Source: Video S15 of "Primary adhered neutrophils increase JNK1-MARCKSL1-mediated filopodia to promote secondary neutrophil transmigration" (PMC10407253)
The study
The authors film human neutrophils interacting with cultured human umbilical vein endothelial cells (HUVECs) inflamed with TNFα, and test the role of endothelial kinase signalling in the steps of transendothelial migration.

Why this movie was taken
It belongs to a set comparing HUVECs transduced with GFP alone, GFP-JNK1 or GFP-JNK2; this one is probably GFP-JNK1. A confluent HUVEC monolayer, treated with TNFα overnight, sits in a flow chamber (0.8 dyne/cm²) and primary human neutrophils are perfused over it, added at the start of the video. Single greyscale transmitted-light widefield panel (10x objective); no fluorescence is shown, so GFP is not visible. Clock at top left in min:s, from 00:00 to about 14:2x (last digit hard to read). Scale bar 100 µm.

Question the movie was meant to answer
How do neutrophils interact with this endothelial monolayer under flow over about 15 min, and does the overexpressed protein affect any step?

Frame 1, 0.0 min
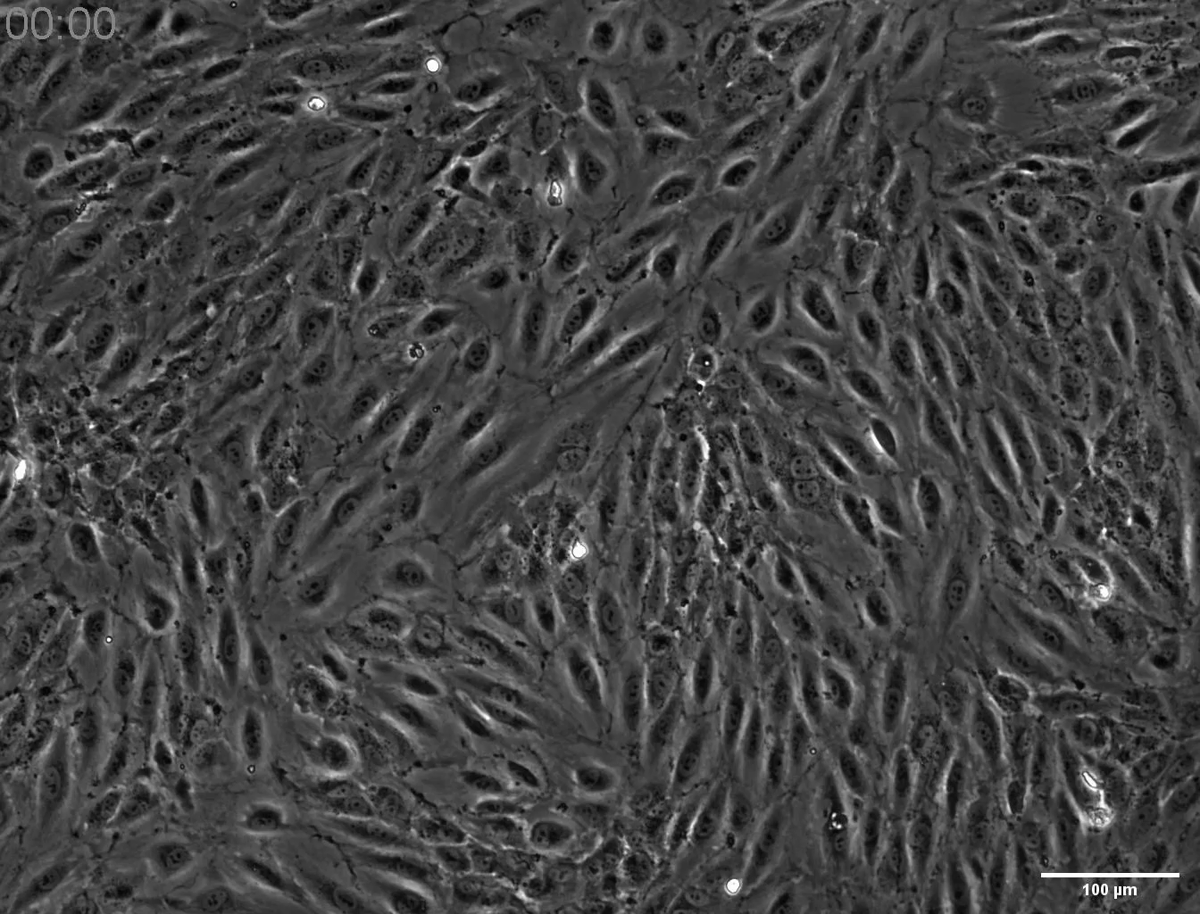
The endothelial cells here form the barrier that neutrophils must cross to leave the blood. Overnight TNFα is known to make HUVECs display E-selectin, ICAM-1, VCAM-1 and bound chemokines. Under flow, neutrophils first tether and roll on selectins, then chemokine signals activate their β2 integrins, which hold them on ICAM-1. They flatten, crawl, and squeeze between or occasionally through endothelial cells. In phase contrast, a rounded neutrophil above the monolayer is highly refractile, and it turns flat and dark once it has slipped underneath, so the optics report each step. The experiment asks whether extra endothelial protein, probably JNK1, changes any step; the parent study links JNK1 to MARCKSL1 and filopodia that help later-arriving neutrophils cross.

At this moment the barrier is essentially unchallenged. The HUVECs are confluent, many of them elongated and aligned in local swirls, a shape common after prolonged TNFα, with nuclei and nucleoli visible and thin borders marking cell contacts. Some patches are granular and crowded, perhaps stressed cells. Only about ten strongly refractile bodies lie scattered on the layer; these could be the first neutrophils or rounded, dying endothelial cells, and a single frame cannot separate them. No crossing can be judged yet.

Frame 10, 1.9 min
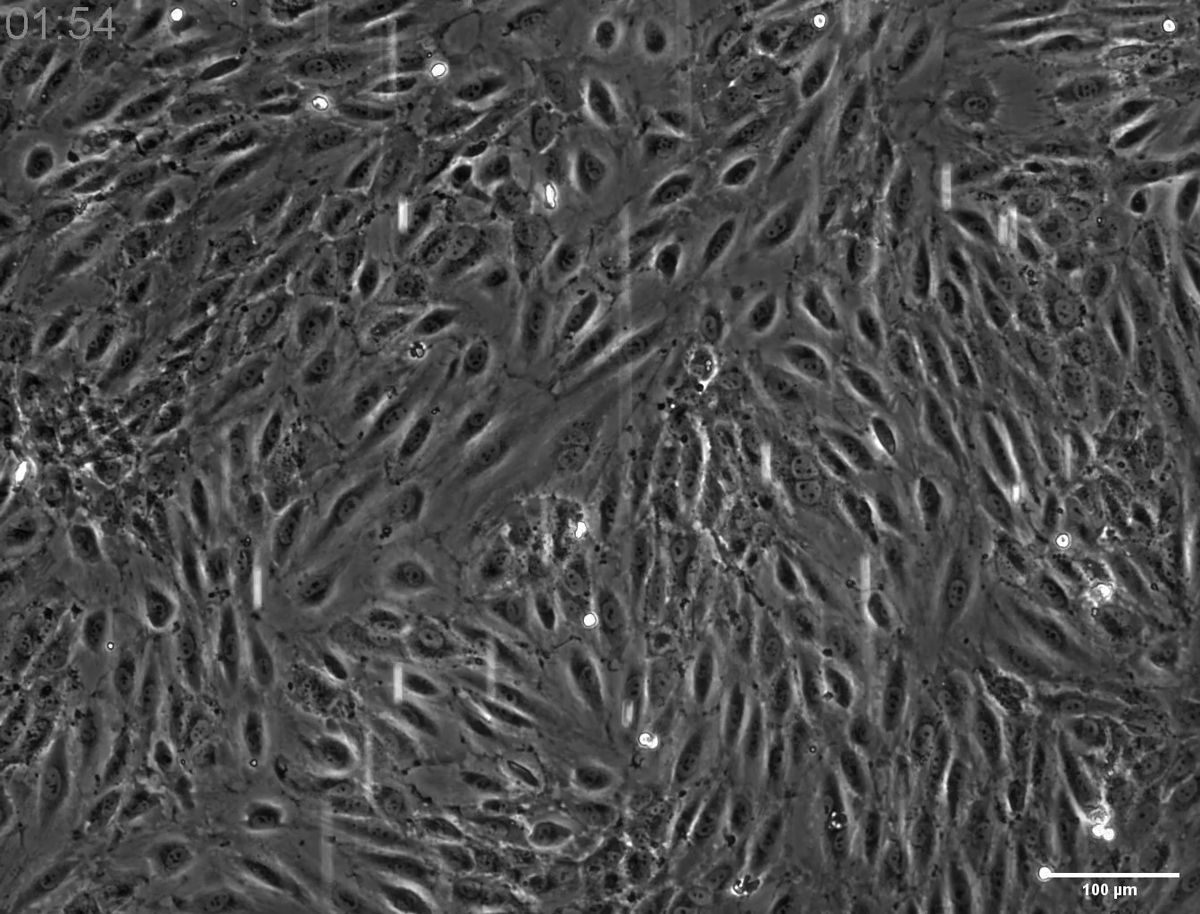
The first wave of neutrophils reaches the endothelium, and a few stop within seconds. For more than a minute the monolayer sees no visible passing cells. By 1.7 min the first clear streaks and stationary bodies appear, and by 1.9 min many parallel streaks mark neutrophils carried along the flow axis during the exposure. The long, faint streaks are probably cells higher in the faster fluid; the short, bright ones probably travel slower near the endothelium, where they could tether or roll on E-selectin, though these frames cannot resolve rolling.

About half a dozen new round bodies are sharp rather than smeared. At least two, including one beside the granular patch, hold position over about 13 s, consistent with arrest, probably through chemokine-activated β2 integrins. They remain round and refractile.

Some bodies present at the start are already behaving like neutrophils that arrived earlier. One on the granular island crawls about 14 µm while changing shape. Another, near the lower edge, shrinks from 1.3 min to a bright bead on a dark lobe by 1.7 min and is nearly all dark by 1.9 min, the first candidate entry in the movie. Others stay put and could be rounded endothelial cells or debris. The monolayer looks intact.

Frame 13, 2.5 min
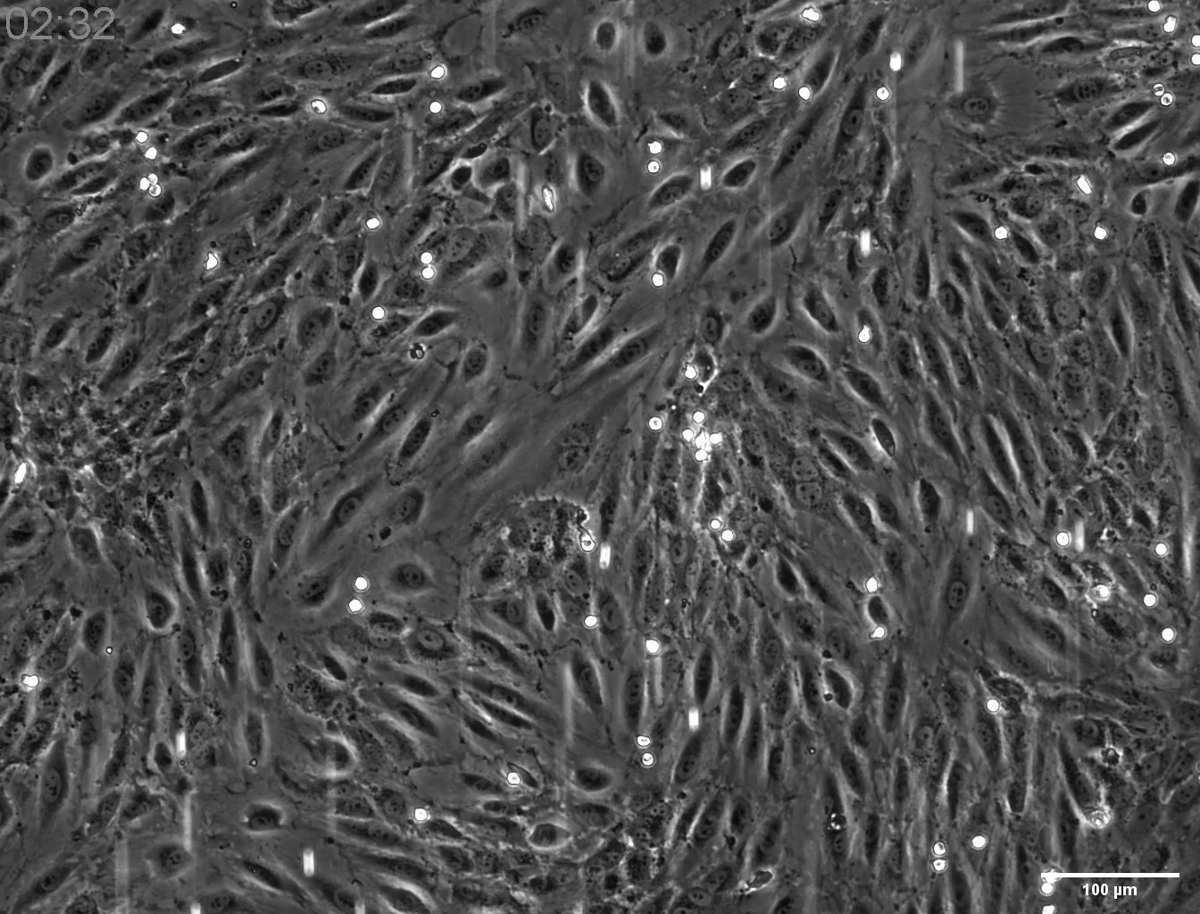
The TNFα-activated endothelium is now capturing neutrophils faster than it loses them: in 38 s, roughly a dozen bright bodies become about sixty. Many new cells hold their place over successive 12 to 13 s intervals, so this is mostly firm arrest, probably chemokine-triggered β2 integrin binding to ICAM-1. Capture is not permanent everywhere, since two bright bodies at one site disappear by 2.1 min, probably swept off.

Arrest is patchy. Four or five neutrophils land together on the granular ridge by 2.1 min and more join them, while elsewhere new arrivals settle next to stationary cells, often as pairs along the flow axis. In other flow assays, adherent leukocytes tether passing ones through L-selectin and PSGL-1; endothelial cells richer in ICAM-1, which mark preferred adhesion sites in similar monolayers (PMC9827561), or pre-formed clumps could also explain this.

Shape change is furthest along in cells that were there before the wave. The crawling cell on the granular island stretches into a dark-rimmed body with a long tail, probably a polarised neutrophil, and the early dark cell near the lower edge spreads into a broad, grey shape. Most newcomers remain round and refractile, with no convincing crossing among them yet. Without a control, JNK1's contribution cannot be judged.

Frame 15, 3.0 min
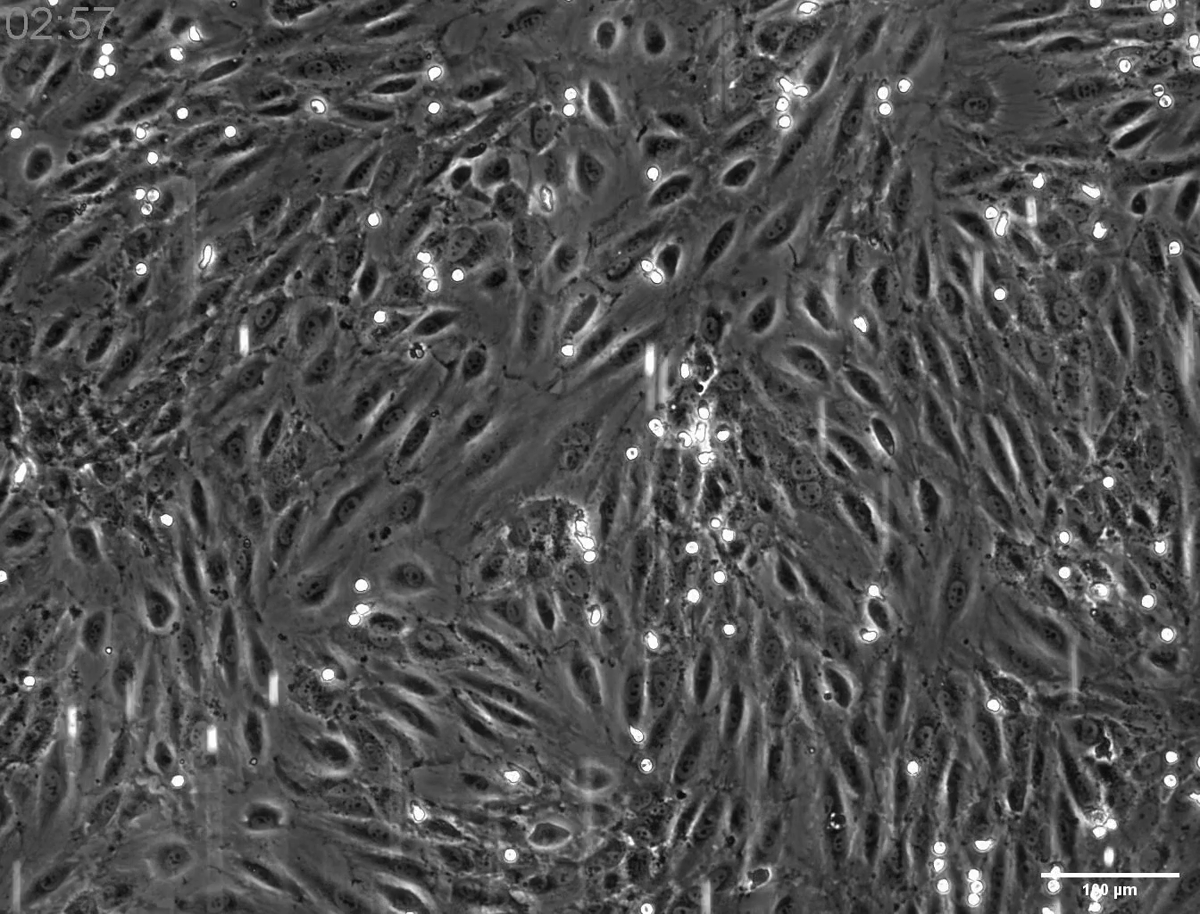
Neutrophil capture still outpaces loss, and some arrested cells are now changing shape, probably moving from integrin holding to active spreading and polarisation. Over about 25 s the bright bodies rise from roughly sixty to about a hundred, while streaks show that more cells are still arriving. New arrivals again gather beside adherent neighbours, forming small groups as well as pairs, which fits secondary tethering or locally sticky endothelium but does not separate the two.

Several neutrophils that were round or only slightly irregular are now elongated or lobed, including cells on the central granular ridge. Chemokine and integrin signals are known to drive the actin protrusion behind such shapes. Some attachments remain weak: one pair shifted a few micrometres along the flow axis, then only one cell remained there. The other may have detached or been recaptured nearby.

The reshaped cells stay refractile, so they are probably still on the apical surface, with no clear crossing yet.

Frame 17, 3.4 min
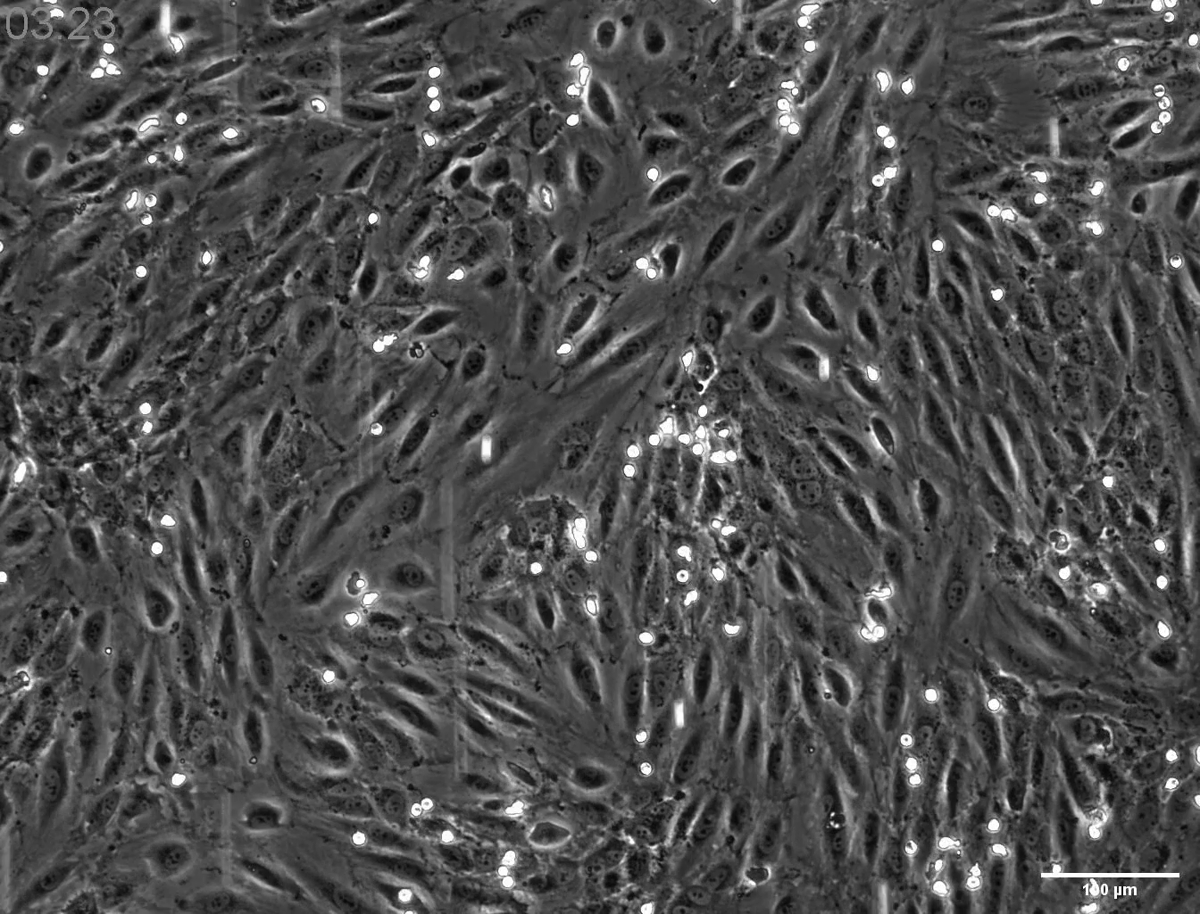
Among the neutrophils of the main wave, the first convincing candidates for entering the endothelium appear, less than two minutes after the wave arrived. In a three-cell group over broad, smooth endothelial cells, one neutrophil stays round for 13 s, then, by 3.4 min, becomes a grey, flattened body with only a small bright bead left. That fits a cell pushing part of itself under the monolayer while the rest remains above. Strong apical spreading could look similar, so crossing is not proven. Its neighbour elongates and then becomes lobed without dimming. Another neutrophil, in the granular area across the field, becomes a dark-centred, bright-rimmed shape.

Capture continues, with perhaps 20 to 30 more adherent cells. Several pairs have grown into strings along the flow axis, one cell at a time. This strengthens the case for adherent neutrophils helping to catch later ones, since sticky endothelium alone need not follow the flow. The endothelial sheet shows no lasting gaps, so any passage is probably local.

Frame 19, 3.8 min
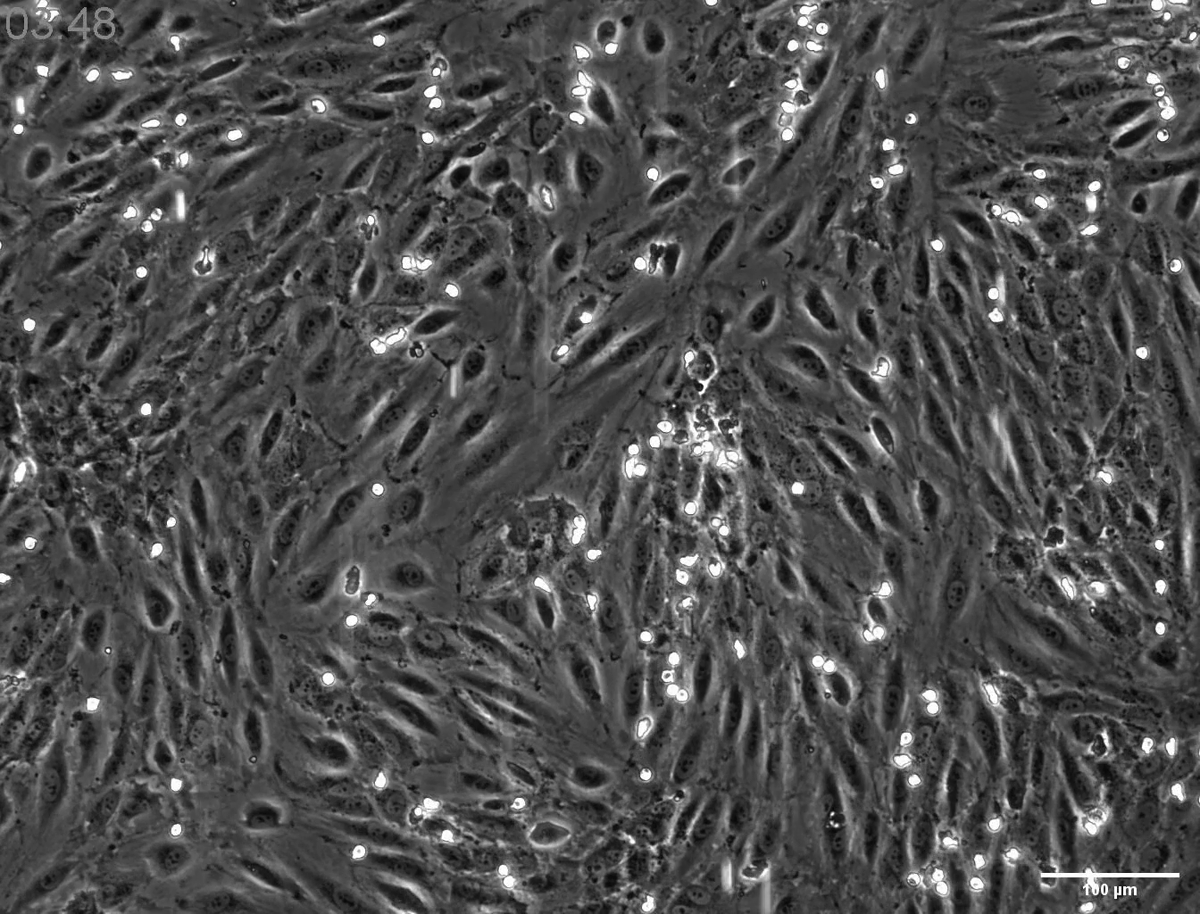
Some neutrophils are now probably getting beneath the endothelium, within about two minutes of arrival. The dark-centred, bright-rimmed cell in the far granular area has become a ragged, phase-dark body without a halo, as expected once a neutrophil flattens under the sheet. Beside a nucleus in the upper-middle monolayer, a dark body replaces one refractile neutrophil, and parts of the central ridge cluster darken too. Widefield images cannot exclude extreme spreading on top or show whether a route is junctional or transcellular.

The earlier candidate in the three-cell group is still a grey, bright-rimmed body, so its crossing remains unproven.

Two other neutrophils, one near the granular island and one right of the ridge, stretch and shift roughly 10 µm, mostly in the last 13 s. This fits integrin-based crawling, perhaps with drag from flow.

Capture continues: three cells settle below the ridge, then a fourth joins to form a short string along the flow axis. The endothelium shows no lasting gaps.

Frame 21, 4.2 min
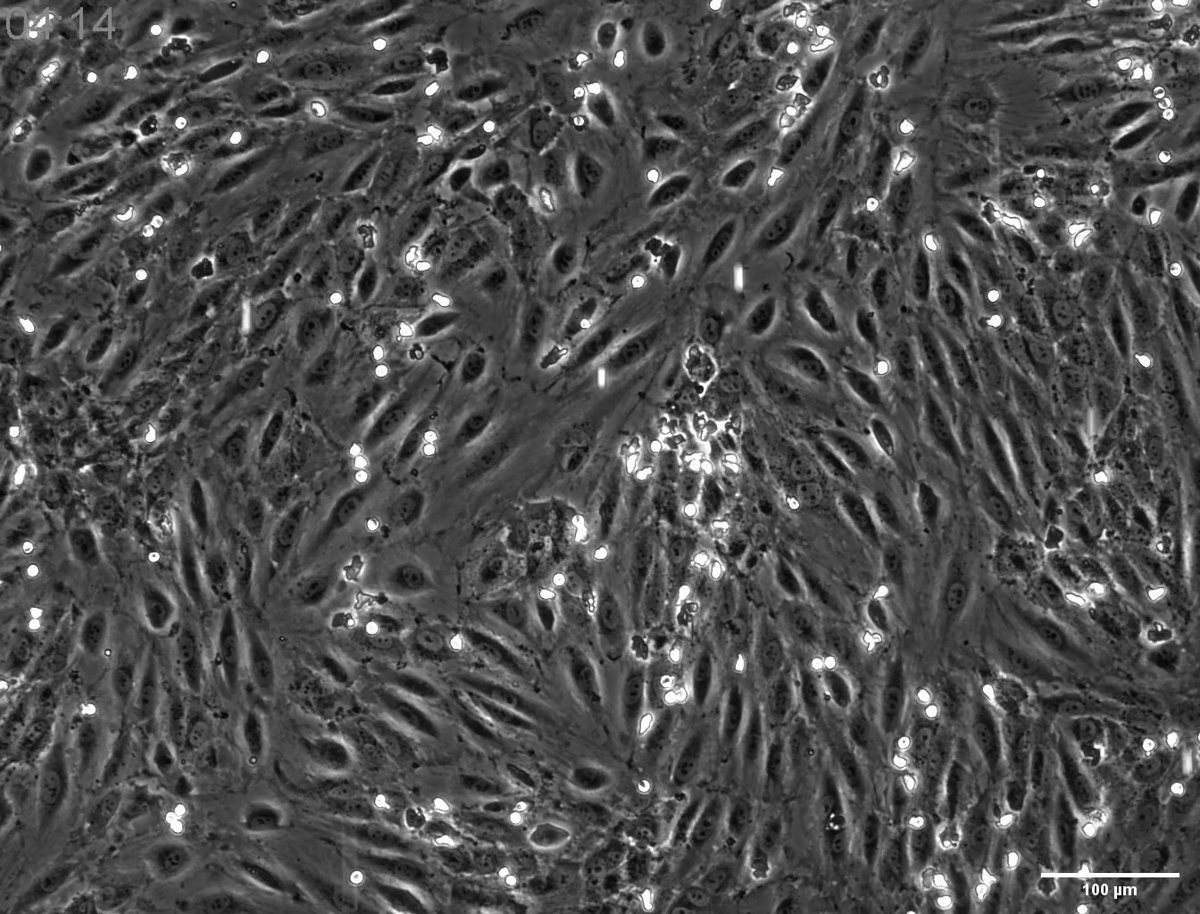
More neutrophils are now probably passing beneath the endothelium. Several bright bodies across the upper-left monolayer, and one below the central ridge, give way to ragged, phase-dark ones. Beside an elongated nucleus left of the ridge, one neutrophil puts out finger-like protrusions and loses most of its brightness over 26 s, which suggests entry is under way. In the three-cell group, the clearest case is now the lowest cell: still round at 3.8 min, it becomes a bright bead on a dark lobe by 4.0 min, and the dark part grows as the bead shrinks by 4.2 min. The earlier candidate turns ragged but stays grey with a bright rim, so its crossing is no better supported; the third cell flattens.

The dark body beside the upper-middle nucleus shifts about 10 µm, apparently against the flow, and stays dark. That fits crawling under the sheet, though neutrophils crawl upstream on top as well (PMC10503216).

Meanwhile, a round neutrophil moves about 25 µm along the flow axis in 26 s, slow enough for selectin-type rolling, and another moves about 10 µm, then stops. Nearby, a string of three and a pair appear within 13 s and hold. Arrival together could mean rapid secondary capture or clumps, so not every string grew singly.

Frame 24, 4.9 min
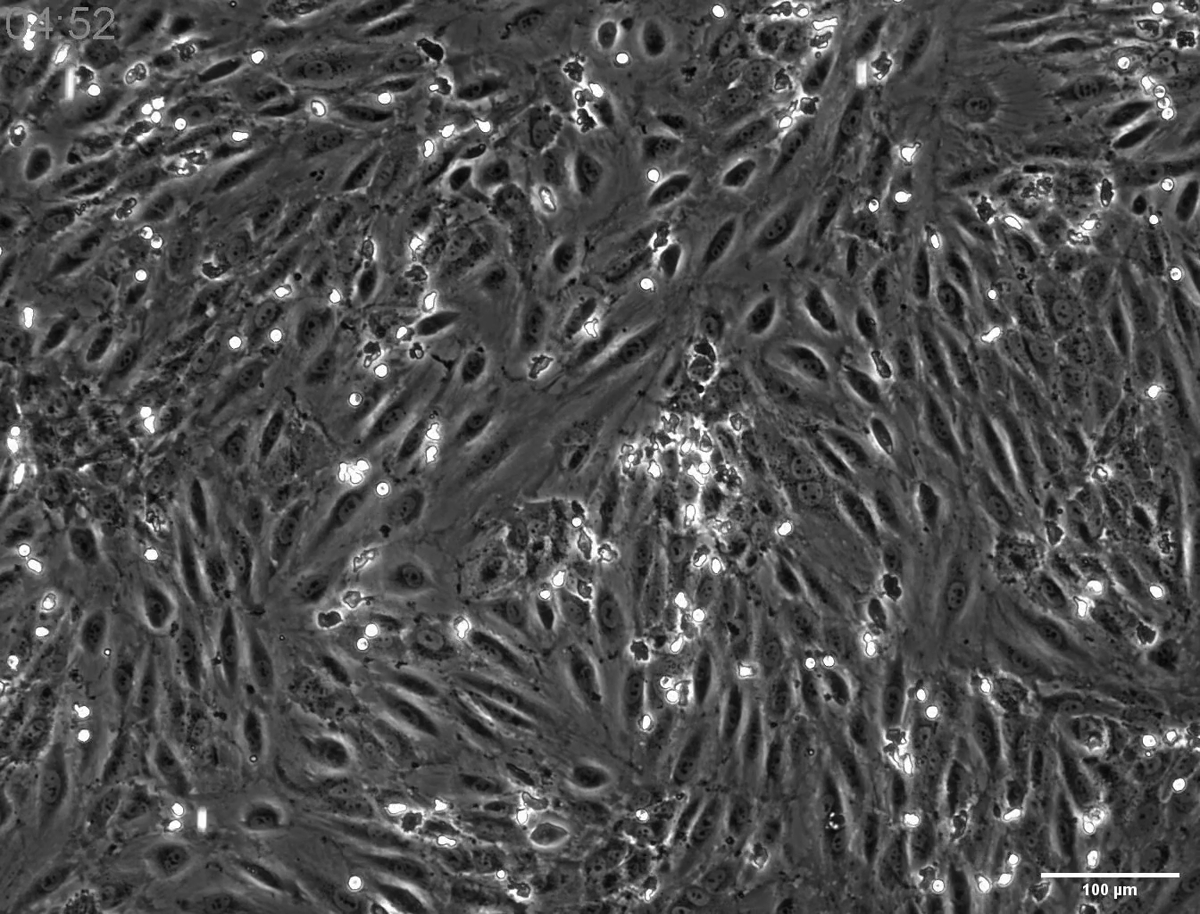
Neutrophils are now moving from arrest to probable crossing nearly as fast as new ones land, so refractile cells give way to phase-dark ones across the sheet. In the upper-left monolayer, a crescent-shaped neutrophil shrinks to a bright remnant, then becomes wholly dark over 38 s. In a nearby pair, the upstream partner of a still-round cell becomes irregular, then mostly dark, within about 26 s. Since both sit in nearly the same place, the difference probably lies in each cell's activation or its access to a junction.

Left of the ridge, a string of three holds its round shape until 4.4 min, then all three become lobed within 13 s and stay bright. Shared chemokine or signalling between touching neutrophils could synchronise them. Another newcomer turns angular within 13 s of being seen.

One earlier dark body shifts several micrometres and becomes paler, as expected if it is thinning beneath the sheet. Fresh round cells still arrive, and the endothelium shows no lasting gaps.

